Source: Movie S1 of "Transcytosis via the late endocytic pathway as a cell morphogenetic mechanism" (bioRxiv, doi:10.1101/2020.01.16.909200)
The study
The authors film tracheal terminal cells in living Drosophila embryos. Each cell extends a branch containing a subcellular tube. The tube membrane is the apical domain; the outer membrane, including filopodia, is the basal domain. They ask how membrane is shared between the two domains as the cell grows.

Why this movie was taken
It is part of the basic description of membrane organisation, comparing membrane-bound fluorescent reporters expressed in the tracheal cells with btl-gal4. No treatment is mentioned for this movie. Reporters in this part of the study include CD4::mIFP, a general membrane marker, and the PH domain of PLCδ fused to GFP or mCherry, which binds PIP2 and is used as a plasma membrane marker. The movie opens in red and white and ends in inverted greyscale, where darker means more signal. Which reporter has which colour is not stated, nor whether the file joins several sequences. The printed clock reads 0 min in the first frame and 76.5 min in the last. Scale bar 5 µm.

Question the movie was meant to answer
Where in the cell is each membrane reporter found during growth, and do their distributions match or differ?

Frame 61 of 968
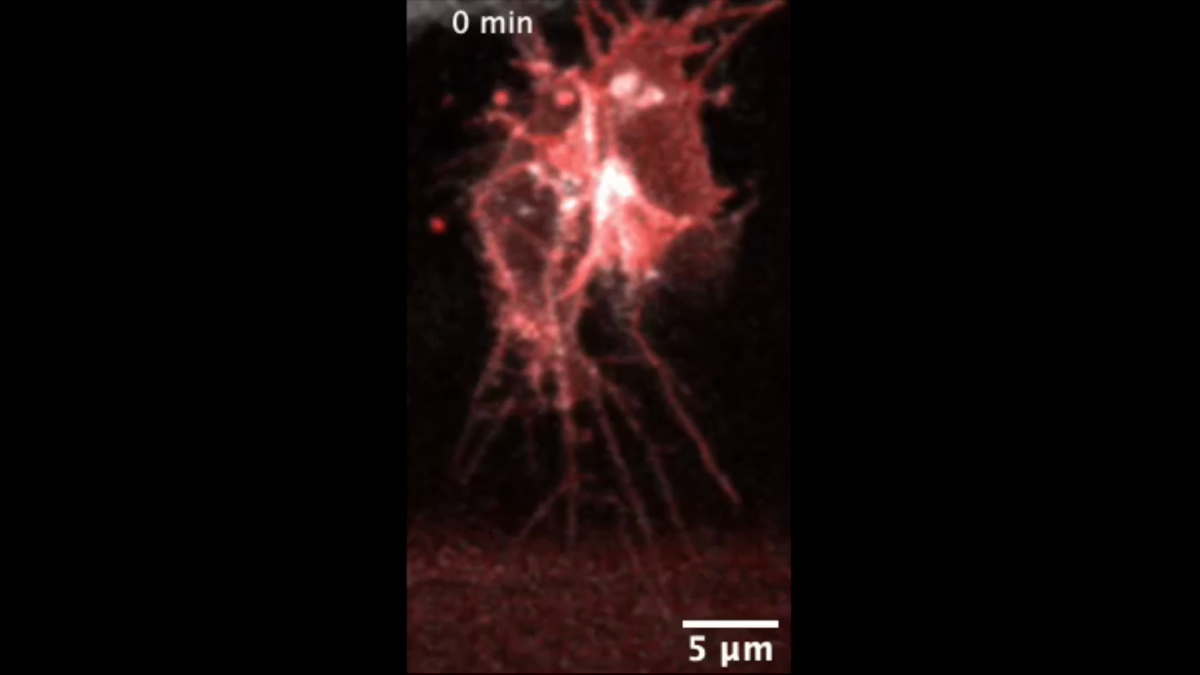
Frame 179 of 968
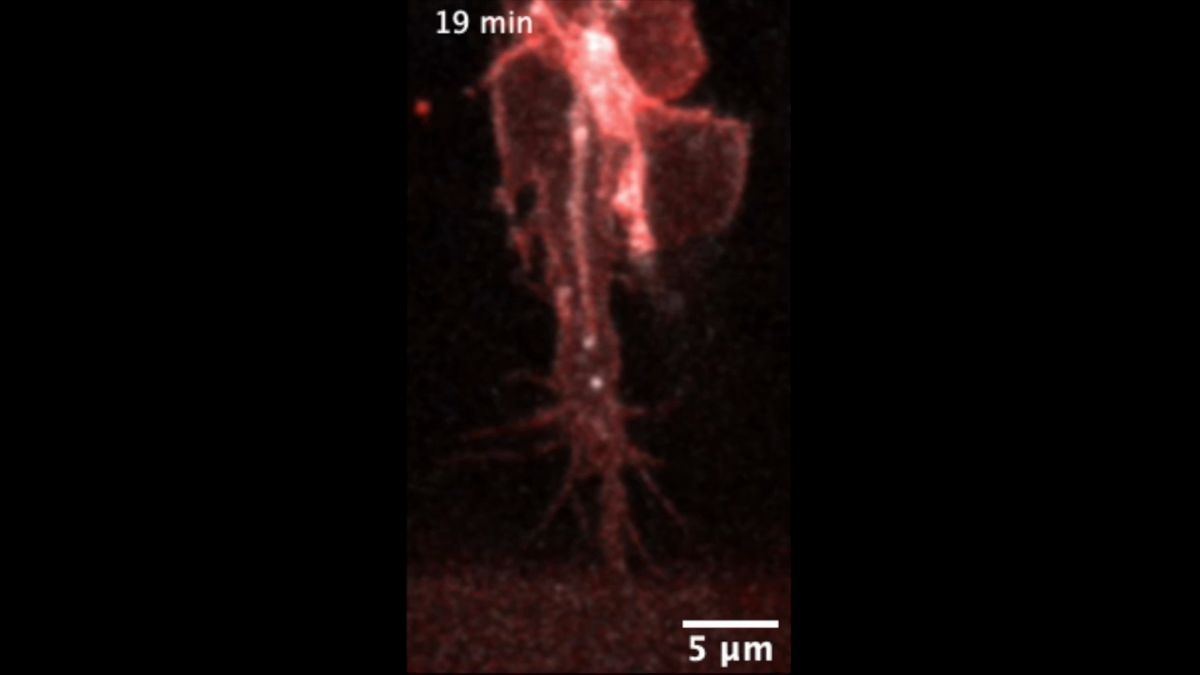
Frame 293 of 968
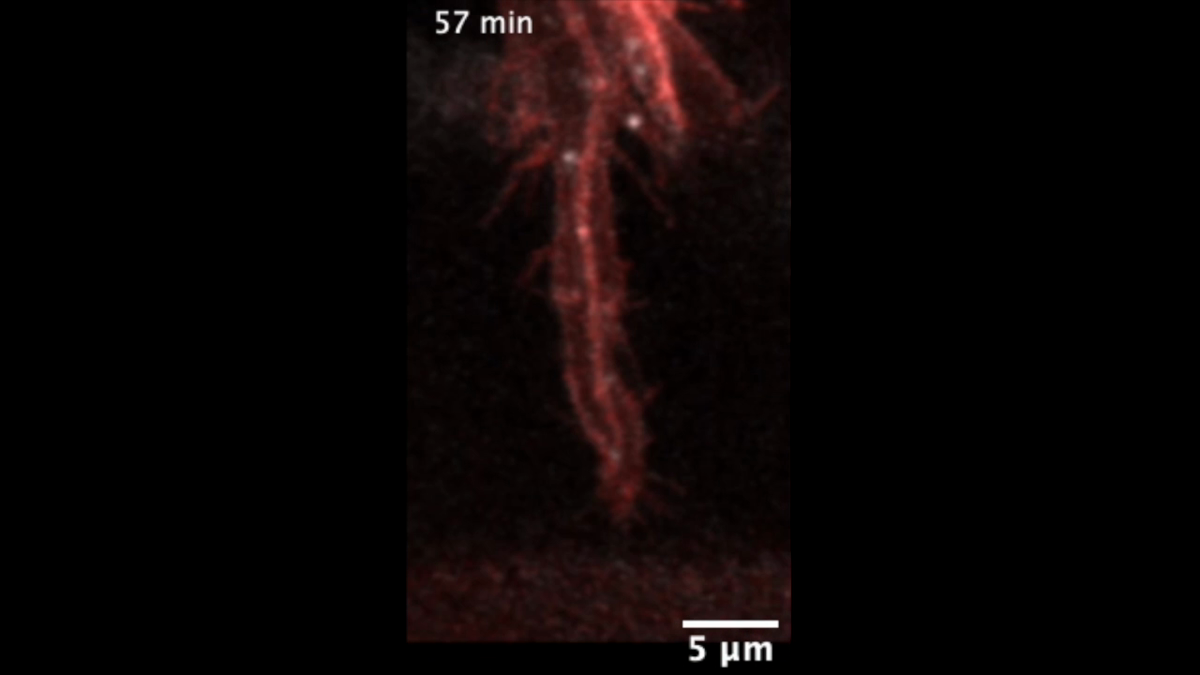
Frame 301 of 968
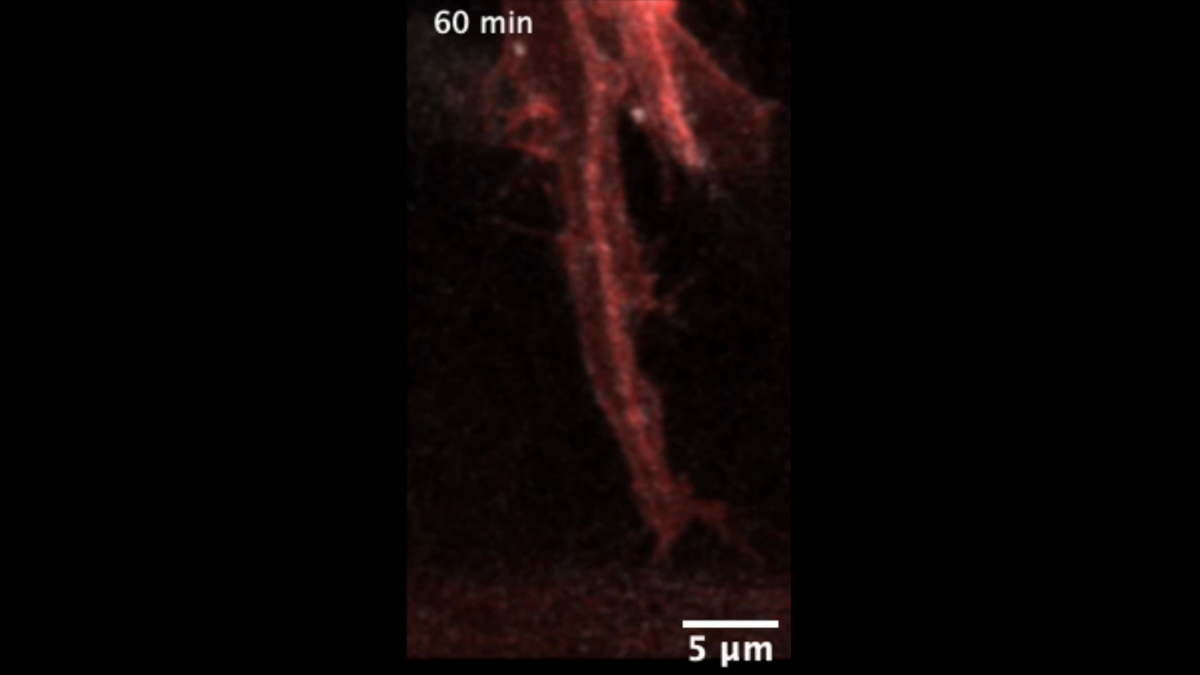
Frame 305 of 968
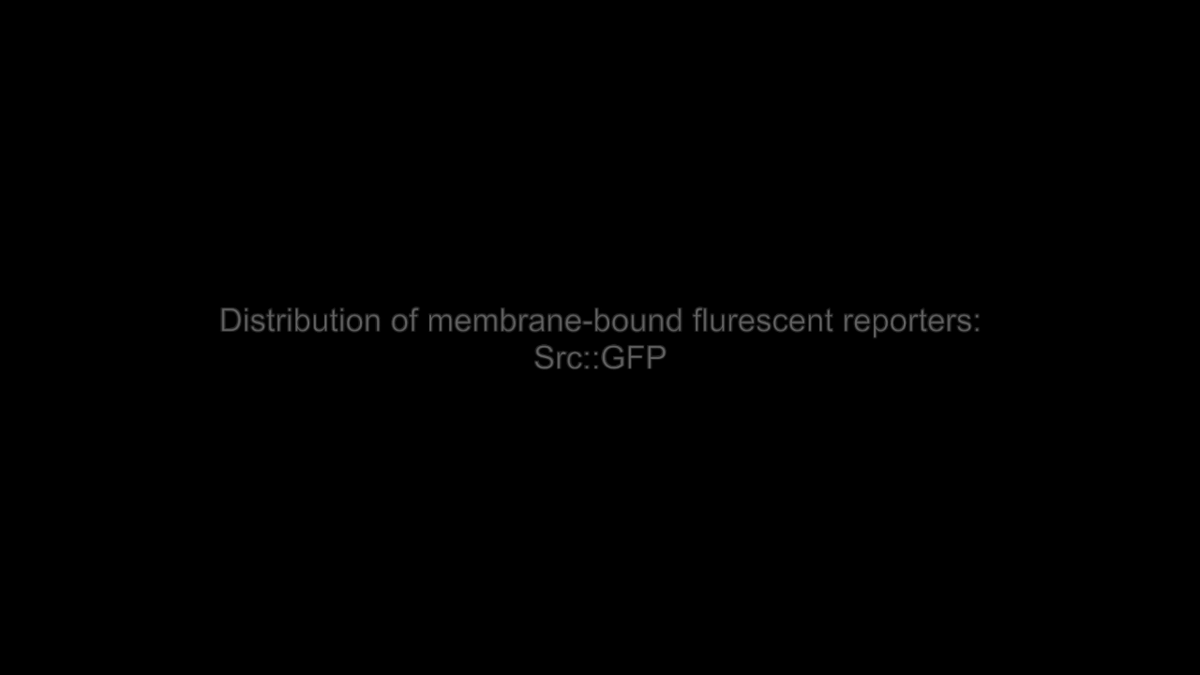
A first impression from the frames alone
CD4::mIFP-rich, PH::GFP-poor compartments repeatedly sit just ahead of the growing tube, often as an in-line pair. Seen: one or two compact CD4::mIFP spots lie at or ahead of the tube's end at 10, 15, 18, 19 and 22 min, without matching PH::GFP. The authors mark them at 10 and 18 min. The notes put the pair about 4 µm apart at 18 min and 2 µm at 19 min. Known: PH(PLCδ) reports PIP2, which is scarce on endosomes. Inference: a small number of large, PIP2-poor endosomal compartments may travel with the tube's end and pass membrane between basal and apical domains. Identity persistence and fusion are not shown.

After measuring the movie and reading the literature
Known endosomes sit ahead of growing tube
In one filmed cell, bright membrane spots sit at or just ahead of the growing tube in all 22 images from 9 to 30 minutes and are mostly missing there in the next 18; the authors already mark these spots and identify such spots as late endosomes.

A tracheal terminal cell builds a tube inside itself while its outer membrane grows. The first reader noticed CD4::mIFP spots ahead of that tube without matching PH::GFP and suggested PIP2-poor endosomes travelling with the tube's end.

The tests that cannot be done come first. Movie S1 has no endosome marker, so it cannot identify its own spots. At one image per minute it cannot follow individuals. It cannot show membrane passing anywhere.

The spots are real. After removing held stills, a CD4 spot lies at or ahead of the tube end in 22 of 22 images from 9 to 30 min in this one cell (tube ends by eye, since two detectors failed). CD4 there is about three times its surroundings. PH equals its surroundings, although the same measurement finds PH on the tube, and red is not clipped. Thus the spots are not PH-enriched; "PH-poor" is not shown (p=0.06). A second spot was listed at 10 time points; both spots are ahead and in line at 5 of those 10, and side by side at 10-11 min.

The pattern stops. From 31 to 48 min, 16 of 18 images have no such spot in front and two have a weak one. So "repeatedly" holds for a 22 min window.

CD4 spots ahead of the tube recur in 3 of 3 other CD4 cells, in S7, S2 and S6. In the PH::GFP-only control of S4, 0 of 36 images contain an interior spot of even half the typical CD4 contrast. In S7 the front zone is occupied in 150 consecutive 8 s images, but spots meet, split and dim; S2 is less continuous. Persistence of one compartment is unproven.

The paper already reports this. Its text cites this movie for CD4-positive, PH-negative structures ahead of the tube. Fig 1F appears to show this same cell and pair, and Fig S1 repeats it with other reporters. Other cells supply the identity: Rab7 on nearly all CD4 vesicles, Rab5-to-Rab7 conversion and dLamp1, and loss of FYVE vesicles under dynamin block with recovery. Passage of membrane to the basal domain is the authors' model. The EMBO Journal version, which I opened, says the same.

What remains mine is small and from one cell: ratios, continuity and a later gap. Fig 7G shows no general loss of FYVE vesicles with time in control cells, so I do not generalise the gap. The observation is correct, the endosome reading is well supported by the authors, and travel with the tube is only partly supported.

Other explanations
1. Nascent tube or plasma membrane: about 4%. Against: no PH enrichment, though PH is detected on the tube; the authors also reject it.
2. Golgi or biosynthetic carriers: about 4%. Against: Rab7 on nearly all, mature Crb::GFP. For: Golgi is present in the growth cone.
3. Display artefact (clipping, held frames): under 2%. Against: no clipping, 22 distinct images.
The next two are not exclusive of the main explanation:
4. Unrelated vesicles passing the tip rather than persistent compartments: not excluded in Movie S1 (1 min sampling). In S7 (1 cell) the front zone is occupied for 150 consecutive 8 s images, but spots meet, split and dim at images 77-93, so turnover of individuals is open.
5. Reporter overexpression enlarging endosomes: not excluded. Src, palm and myr reporters label spots too (Fig S1) but are also overexpressed.

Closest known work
PMC7429744 (EMBO J 2020; opened, passages read): published version of the source. Same: CD4-positive, PH-negative spots ahead of the tube, same movie (EV1), endosome conclusion. Left as new: only the per-spot ratios, the 22-of-22 continuity and the later gap, each from one cell.
Gervais and Casanova 2010 (not opened; known only through the source): Par3 ahead of the tube, suspected over-expression artefact.
PMC7056964 (not opened; search listing only): Rab GTPases in tracheal terminal cells; nothing claimed from it.

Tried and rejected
Two automatic tube-end detectors failed or were erratic, so ends were read by eye; I did not re-read them blind. PH depletion: tested, not significant (p=0.06), and projection adds overlying membrane, so dropped. Spot fusing with the tube at 30-31 min: not shown; by eye the tube end does not gain and 1 min sampling permits departure. Identity tracking in Movie S1: rejected, jumps up to 4.7 um. S7 tracker: gate near 0.9 um limits its maximum step, it switches spots near image 178 (track cut at 177), and its per-frame spot counts used too low a threshold and are discarded. S6 detection: 10 of the 12 displayed images have a detection at or below row 340, 1 has only a weak one near the tube (row 306) and 1 has none; some detections there are on the tube. S2 kymograph shows jumps and gaps early on, not a single steady track. The Fig 6 caption's '8 frames per second' conflicts with the S7 clock, 8 s per frame.

